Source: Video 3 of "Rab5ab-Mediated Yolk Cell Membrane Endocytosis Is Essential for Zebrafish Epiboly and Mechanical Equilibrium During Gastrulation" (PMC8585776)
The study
The authors ask what endocytosis in the yolk cell does during epiboly, when the enveloping layer (EVL, the surface cell layer) and deeper cells spread over the yolk. They inject morpholinos into the yolk syncytium at the 512-1024-cell stage, so that only the yolk cell is targeted.

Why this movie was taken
It compares tracer uptake in two live embryos side by side: left, control morpholino (cMO); right, rab5ab morpholino, medium dose (RabMO). Embryos were soaked in a red fluorescent tracer at sphere stage, then rinsed. The caption says Rhodamine B-dextran (fluid uptake) for 5 min; the related figure uses lectin-TRITC (membrane label), so the tracer is not fully certain. Red is the tracer; no structures are labelled. Confocal, 20 µm stacks, stated as every 4 min. Printed clock, apparently h:min:s, runs from 00:00:00 to 02:09:37; some file frames are repeats. Scale bar 25 µm.

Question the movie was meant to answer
Does rab5ab knockdown in the yolk cell change the amount, position or timing of tracer uptake compared with control?

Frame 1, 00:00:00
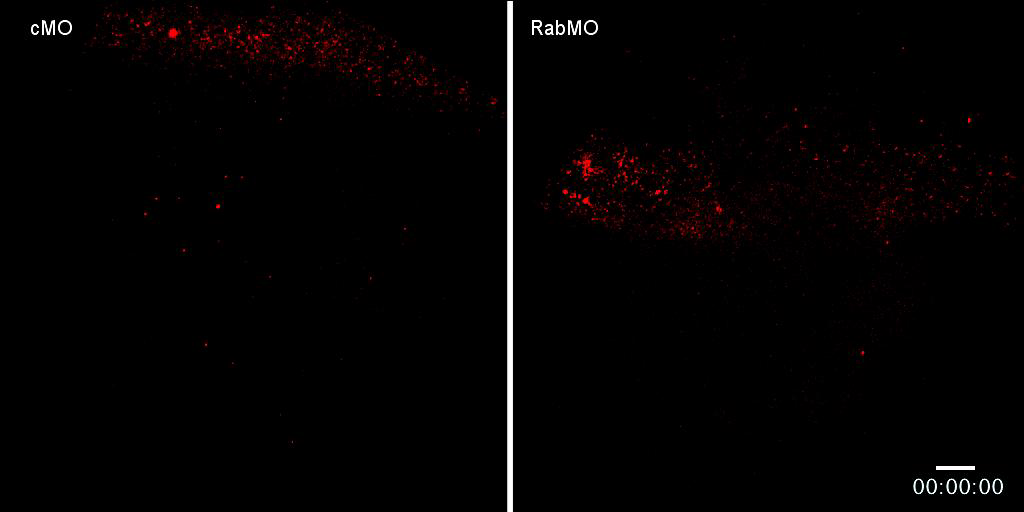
The yolk cell is one giant cell beneath the blastoderm. Near the EVL margin lies its nucleated, cytoplasm-rich yolk syncytial layer, which thins into a cytoplasmic sheet and plasma membrane over the remaining yolk. During epiboly the EVL, attached to the syncytium at its edge, is drawn toward the vegetal pole, so the yolk surface ahead must shrink. In fish, earlier work found a belt of endocytosis just ahead of this margin, thought to remove that membrane. Rab5 is a GTPase that supports early endosome formation and fusion; knocking down rab5ab in the yolk alone tests whether the belt depends on it.

The control yolk cell probably already has such a belt: dense, fine tracer puncta form a continuous arc, while the vegetal yolk surface has only scattered spots. The knockdown embryo also has a band, so tracer-positive structures are not abolished, but it is patchy, with coarse clusters at one end and fainter, sparser puncta elsewhere. Those clusters could be enlarged or aggregated endosomes, or tracer stuck to the surface. The margin is unlabelled, so I infer its position, and the bands' different heights may reflect mounting or stage. One frame cannot separate rab5ab loss from uneven labelling.

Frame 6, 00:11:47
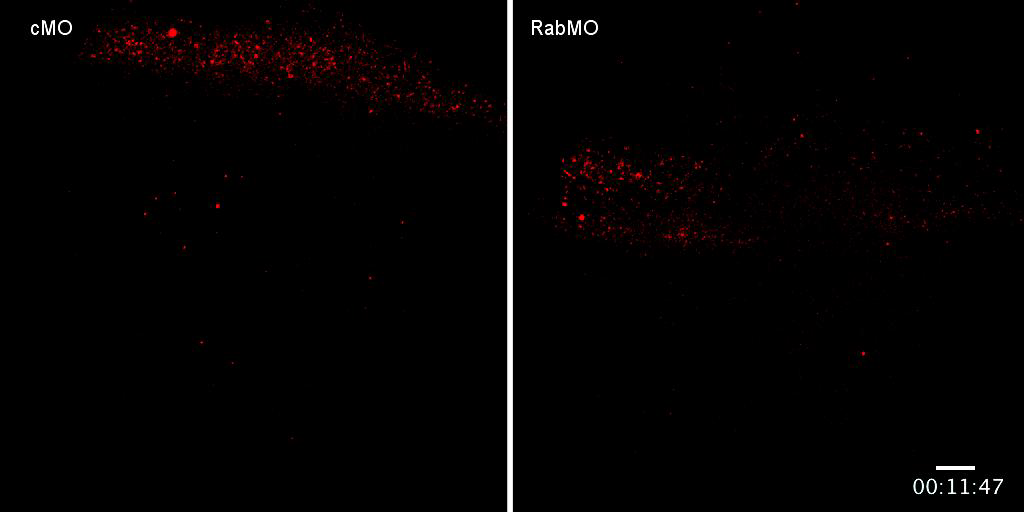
The control yolk cell is still gathering tracer into its marginal belt: the belt's summed signal rises by roughly 40-50%, with more and coarser puncta, while stationary spots nearby keep their brightness, so a change of display or exposure is unlikely. Because the embryos were rinsed, the added tracer probably comes from label still bound to the yolk membrane or left in the surrounding fluid; focus could add to it. Early endosomes grow by fusing with incoming vesicles and with each other, which fits the coarsening. The belt's vegetal edge moves forward about 10 µm. Several bright vegetal spots stay fixed, so the embryo is not drifting, but several fainter ones shift 2-4 µm, mostly toward the belt, a first hint that the yolk surface may creep animalward.

The knockdown yolk cell does the opposite: its tracer signal falls by about a third to 40%. The coarse clusters break up, the far part of the band loses about half its distinct puncta, and the band begins to part into an animal and a vegetal strip at its bright end. Since tracer was present here to begin with, Rab5ab loss may prevent endosomes from collecting or keeping it, though loss from the surface or a focus change remains possible.

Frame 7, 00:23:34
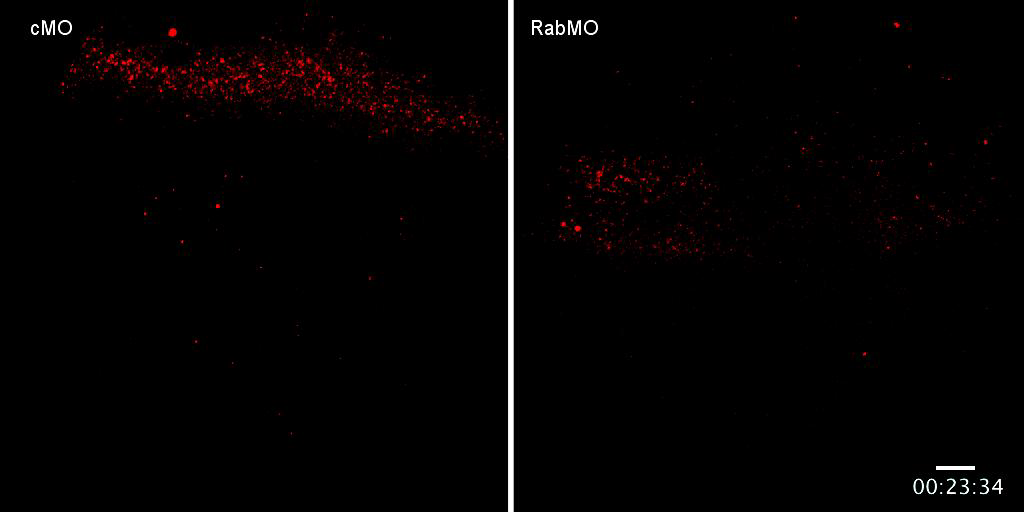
The control yolk cell's endocytic belt is travelling vegetally with the margin while still filling: both its edges shift by roughly 10-16 µm, about 1 µm/min, and its tracer signal rises by another 40% or so. Endosomes are probably carried along in the advancing syncytial cytoplasm and topped up by new uptake. One large spot stayed put as the belt passed and now sits at its rear edge, so it is probably not on the yolk cell at all; the bright vegetal spots that are just as motionless may also lie off it. Fainter vegetal spots again shift 2-5 µm, mostly toward the belt. The gap therefore closes chiefly because the belt advances, with perhaps a slow animalward creep of the yolk surface, as the actomyosin flow known from earlier work would predict [PMC12912265].

The knockdown belt also advances, its edge and coarse spots shifting about 7-13 µm and blastoderm spots about 7 µm, but its puncta grow sparser and dimmer and the gap between its two strips widens. Its signal is now less than half the starting level, whereas a stationary spot in the same embryo's view has dimmed only about 15%, so uniform bleaching is not enough. Weak endosomal retention of tracer would fit rab5ab loss; stage, focus and viewing angle could contribute.

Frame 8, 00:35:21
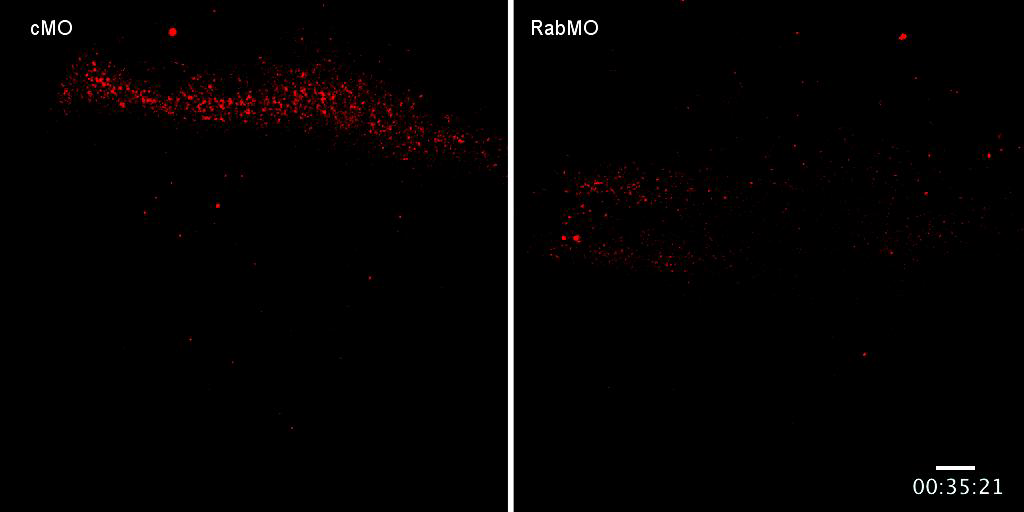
The control margin keeps advancing at a similar pace, carrying its endocytic belt about 12-18 µm vegetally. The belt narrows along part of its length, with puncta thinning at the rear and crowding toward the front, while its total tracer signal still edges up by about a tenth. Narrowing without loss of tracer favours a syncytium shortening along the animal-vegetal axis, or endosomes gathering forward, over rear endosomes being emptied.

Several faint vegetal spots shift about 3-5 µm, mostly toward the oncoming belt, while brighter neighbours stay fixed. The moving ones could mark the yolk surface or cortex flowing toward the margin, as yolk actomyosin did in earlier work [PMC12912265]; the fixed ones probably lie off the yolk cell.

The knockdown belt advances more slowly, roughly 7-10 µm, and stays split into two sparse strips that lose further tracer. Spots behind it shift vegetally too, probably with the blastoderm. Epiboly therefore continues without a dense endosomal belt, though mounting and stage could affect the apparent speed.

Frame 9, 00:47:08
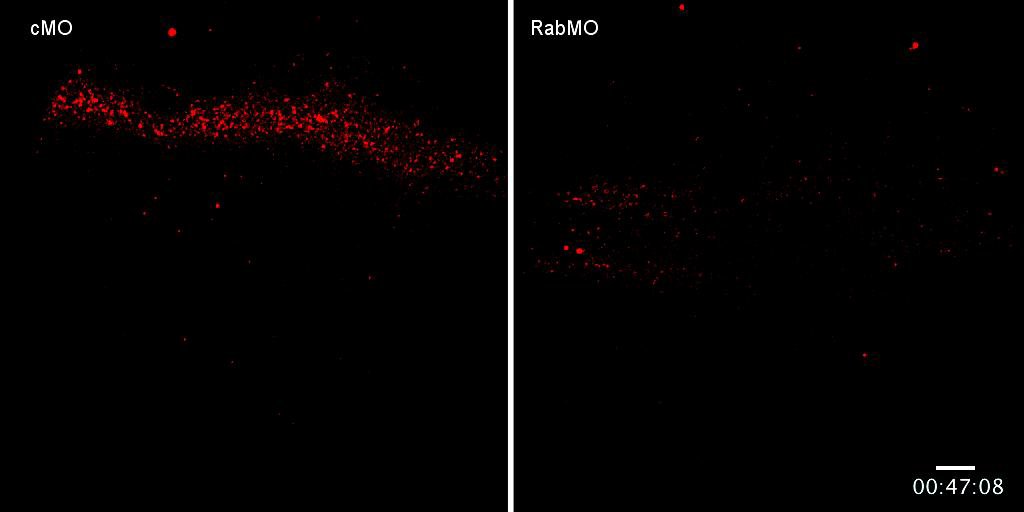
The control yolk cell keeps loading its endocytic belt as the margin advances: the tracer signal rises by about a fifth, with coarse puncta becoming brighter and more numerous. Front and rear move by similar amounts, mostly 8-17 µm, so the belt keeps an average depth near 32 µm and narrows clearly only in one stretch. Continued uptake with endosome fusion would fit. The rear edge is indented about 30 µm wide where the belt was already thin, perhaps because the unlabelled EVL margin advances unevenly.

Bright vegetal spots stay fixed; the fainter ones that shift move only 3-4 µm, one mostly toward the belt and others mainly sideways, so flow toward the belt is slight and not uniform.

The knockdown strips advance about 6-8 µm and two coarse spots 6-8 µm with them, so those spots probably ride with the yolk margin. The spots stay bright while fine puncta continue to fade, the total signal falling by another fifth, which argues against uniform bleaching and fits poor endosomal retention after Rab5ab loss. Low initial uptake is a weaker explanation, since the band began with plenty of tracer at its bright end.

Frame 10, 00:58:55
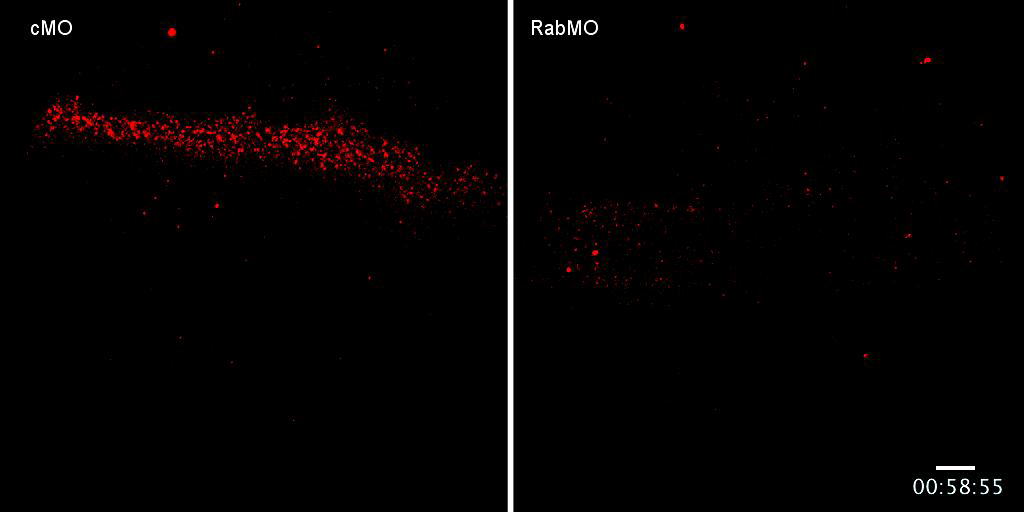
The control margin is evening itself out as it advances. Where the belt was indented, its rear edge moves only about 7 µm, while the regions beside it come forward about 11-19 µm, leaving a nearly straight rear border. The belt's centre advances about 9-15 µm. Tension along the EVL-syncytium boundary, where earlier work describes an actomyosin band [PMC12912265], could pull lagging stretches level, although tension is not visible here. Endosomes crowd or fuse: separable puncta fall by about a fifth while their average area grows by about a third, and total tracer still rises slightly. Bright vegetal spots remain fixed, and the fainter ones creep only about 3 µm, not all straight toward the belt.

The knockdown strips advance about 6-10 µm and spots behind them 6-12 µm, still somewhat less than the control. Their puncta fade and spread across the gap, making the strips less distinct, consistent with poor endosomal tracer retention or focus loss. The two coarse spots have separated, in different directions, so they are not simply carried along with the margin as I suggested; their identities across the gap are uncertain.

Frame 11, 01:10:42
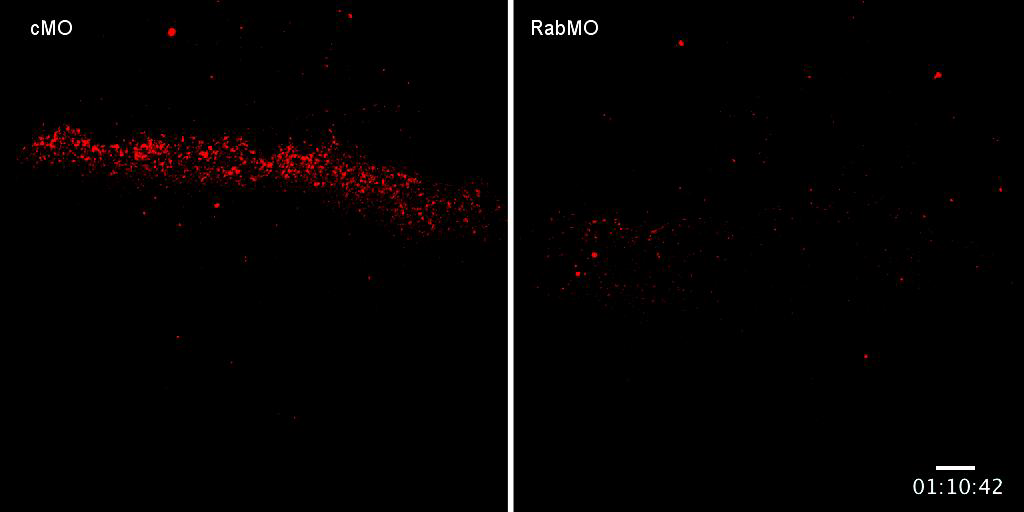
The control margin advances a little faster now, with the belt's rear and front edges both moving about 11-20 µm. Well-separated spots behind the belt move vegetally by a similar 12-16 µm, so they probably ride on the blastoderm surface, and the belt keeps pace with it. Bright spots ahead stay fixed even as the front draws close, but being fixed they probably do not lie on the yolk surface; the creeping ones move only 2 µm or less, so any flow toward the belt is nearly absent in this interval. The belt's flank broadens again to about 30 µm, and a new notch breaks the rear border, so the earlier narrowing and levelling were not steady trends; uneven local contraction or endosomes regrouping could explain this. Tracer gain is slowing: the total rises by less than a tenth.

The knockdown strips advance only about 5-10 µm, and spots behind them about 9-11 µm, so epiboly remains slower. The strips fragment and fade while the control belt stays densely filled, consistent with poor endosomal retention. One coarse spot holds still and the other shifts mainly sideways, so neither is moving with the margin.

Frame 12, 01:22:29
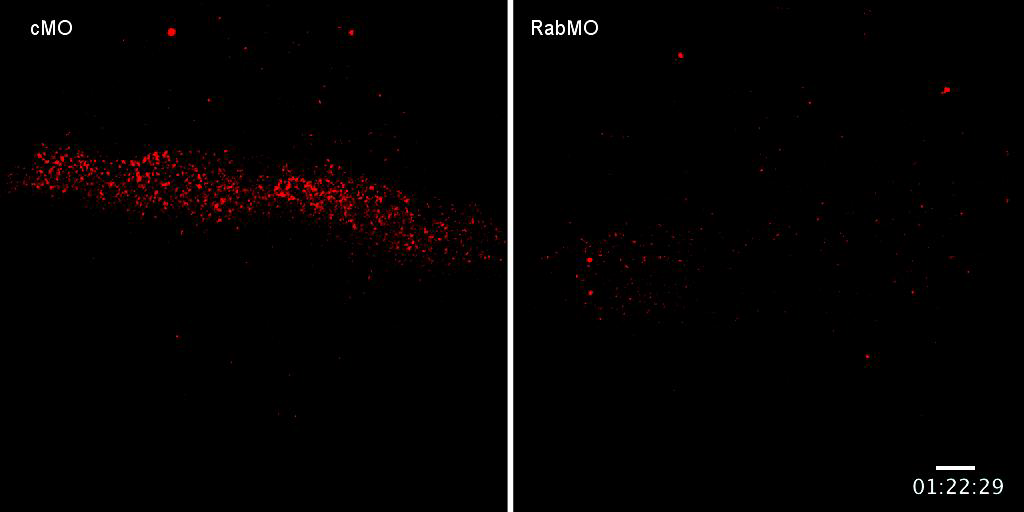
The control yolk cell keeps its endocytic belt moving with the margin, but the endosomes are now spreading out. The rear edge advances about 12-15 µm in many stretches, matching several spots on the blastoderm behind it, while the front advances about 17-24 µm. The belt's middle therefore widens from roughly 30 to 40 µm, and dense clumps loosen into about a quarter more separate puncta. Total tracer has stopped rising, so redistribution of endosomes already loaded explains the widening better than a burst of fresh uptake, unless new uptake is balanced by loss; a locally wider syncytial layer would fit, and focus could contribute. The rear notch travels with the belt, so it probably marks a persistent gap in endosome packing or an uneven margin.

The belt now overlaps the bright stationary spot that lay just ahead, which does not move as the belt arrives, so it probably lies off the yolk cell. Distant vegetal spots barely move.

The knockdown's dim puncta disperse until its two strips are hard to separate, and its signal loss is levelling off. Nearby spots still mostly advance about 7-10 µm, some obliquely, so epiboly continues, slower than the control, without rebuilding a dense belt.

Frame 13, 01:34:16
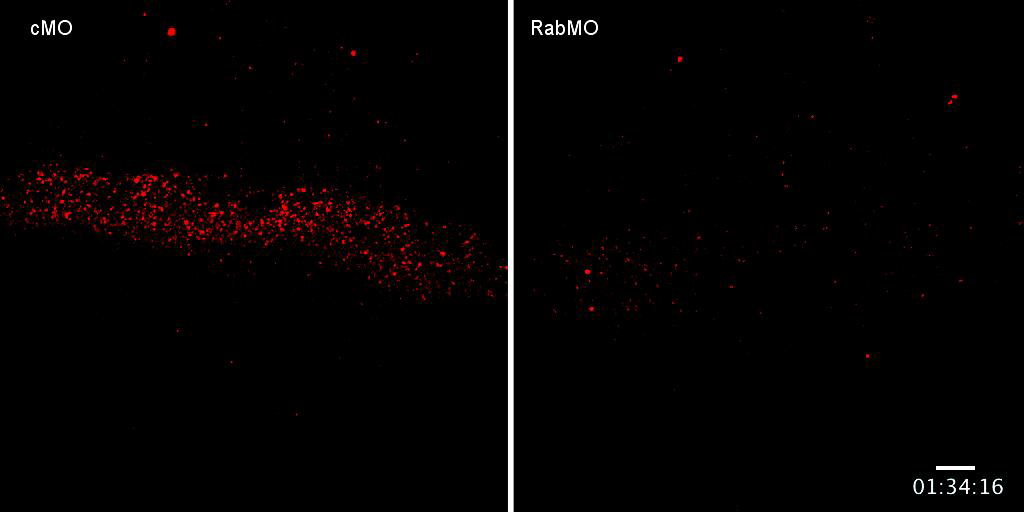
The control yolk cell is still carrying its endocytic belt vegetally at full pace. Much of the rear edge and several spots on the blastoderm behind it advance together by about 12-17 µm, while the front gains roughly 16-23 µm, deepening much of the belt to 40-50 µm, less beside the notch. Its endosomes keep dispersing: the dense ring-like cluster beside the rear notch has loosened into separate coarse puncta, and separable puncta rise by about a quarter while total tracer stays level. This again favours spreading of loaded endosomes over net new uptake. The notch has roughly doubled in width, so it is not a fixed gap in endosome packing as I suggested; endosomes beside it may have moved forward. One vegetal spot shifts about 4 µm toward the belt and others hardly move, so surface flow is slight.

In the knockdown, two bright puncta within the residual band advance about 8-10 µm, as does one spot behind it, but the two brightest blastoderm spots slow to about 3-5 µm, having moved 8-10 µm before. Epiboly is therefore probably faltering, although the band's puncta still shift. The fine puncta remain sparse, neither fading much further nor rebuilding a belt.

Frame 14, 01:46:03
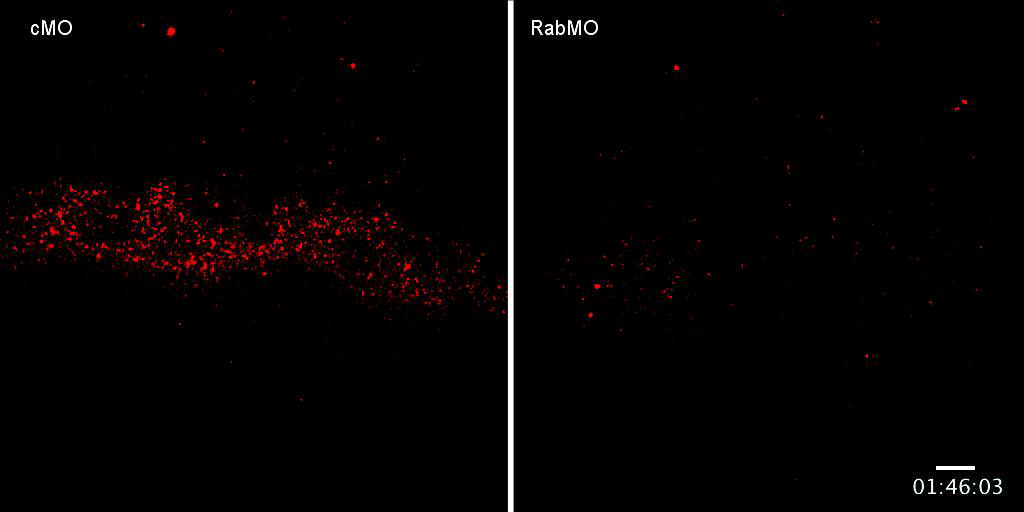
The control yolk cell's endocytic belt is becoming a coarse meshwork as it advances. Its puncta are clearing from an interior patch about 30 µm wide and 20 µm deep, leaving a thinner strip along the front and columns beside it. A smaller sparse area opens further along. Total tracer and the number of separable puncta do not fall, so endosomes are more likely being rearranged than emptied; bulky nuclei or bulging yolk could exclude them, or local focus loss could hide them. The front moves about 20 µm in some stretches but only about 10 µm elsewhere, while blastoderm spots advance about 8-11 µm, slower than before, so endosomes are partly redistributing relative to the margin.

Two vegetal spots, if correctly matched, shift about 4 and 10 µm toward the belt while another stays fixed, so slow animalward flow of the yolk surface gains some support.

In the knockdown, the brightest blastoderm spots advance only about 3-5 µm, with comparable or larger sideways movement in one of them, and two coarse spots move about 4-10 µm. A sparse patch persists at one end, with no belt rebuilt, so movement continues weakly despite poor endosomal accumulation.

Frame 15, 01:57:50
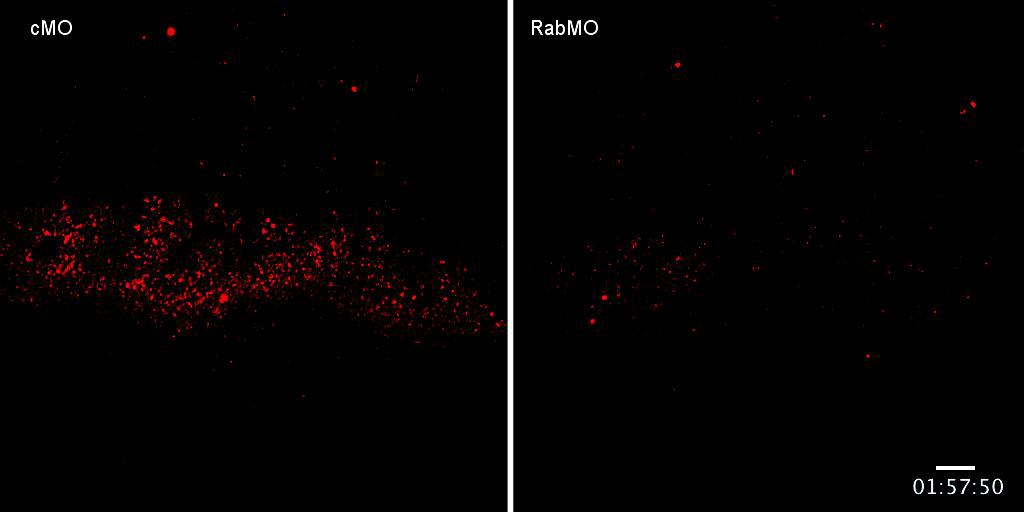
The control yolk cell is spreading its endosomes through a deeper belt as the margin moves on. The front gains about 15-27 µm, least at one end, while the rear gains about 8-14 µm in many stretches. Blastoderm spots mostly advance 10-16 µm, faster than last interval. Separate puncta replace much of the dense front strip, and fine ones scatter beyond it. Because total tracer is level, vegetal transport of existing endosomes through yolk cytoplasm fits better than net new uptake, though uptake ahead of the margin could be balanced by loss. Puncta now partly refill the cleared patch, while smaller gaps open nearby; this favours shifting endosome packing, perhaps around nuclei or yolk, over lasting tracer loss.

One vegetal spot stays fixed and another shifts only 2-3 µm toward the belt, so surface flow is slight in this interval.

In the knockdown, the brightest blastoderm spots have almost stopped: they move 2 µm or less along the animal-vegetal axis, one of them shifting about 6 µm sideways, while two coarse spots in the band still shift about 4-7 µm vegetally. Its residual puncta stay sparse. Epiboly here appears to be stalling while the control continues at about 1 µm/min, and endosomal accumulation has not recovered, though stage and mounting could affect the comparison.

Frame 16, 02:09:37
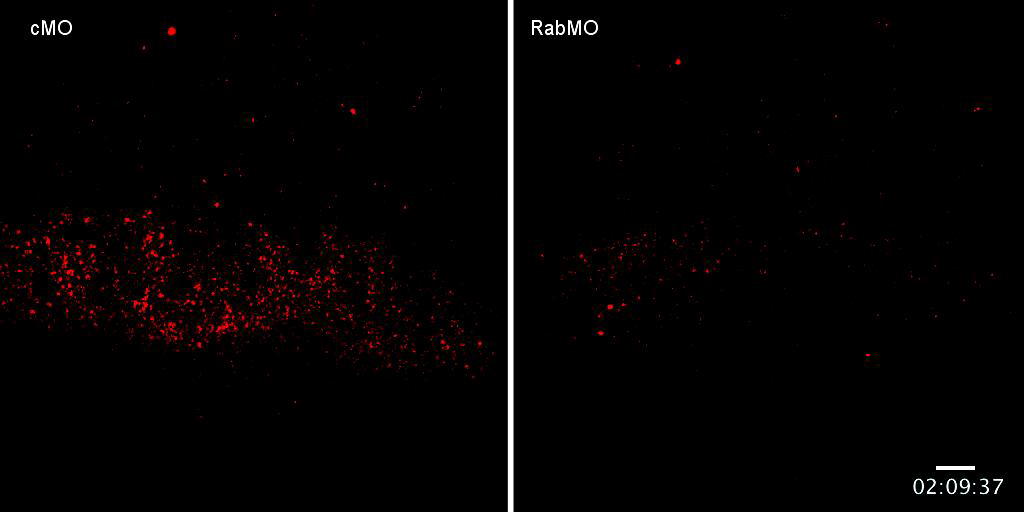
The control yolk cell is still moving its endocytic belt vegetally. Several blastoderm spots advance about 12-15 µm and clumps inside the belt about 11-14 µm, so most endosomes are riding with the margin. The front gains slightly more, about 17-27 µm, but much of the rear only 4-12 µm, so the blastoderm is closing on the rear endosomes and may be starting to cover them. The rear border is now scalloped, with columns of coarse endosomes separated by sparse gaps; nuclei or yolk could be shaping their packing, or EVL cells advancing over it could give it this outline. One flank loses about a fifth of its signal, perhaps to focus, covering cells or degradation. One bright spot stays fixed and is left behind, so it is probably not one of these endosomes. The clearest vegetal spot, if correctly matched, shifts a few micrometres away from the belt, so flow toward it is not visible in this interval.

In the knockdown, two coarse spots shift about 8 µm, obliquely, while blastoderm spots stay put, slip back or move about 3 µm, so margin advance has nearly stopped. The thin residual band keeps or slightly gains puncta toward its animal side, without a dense belt. This fits yolk Rab5ab supporting endosomal tracer accumulation, but one embryo each cannot separate reduced uptake from poor retention or uneven labelling.

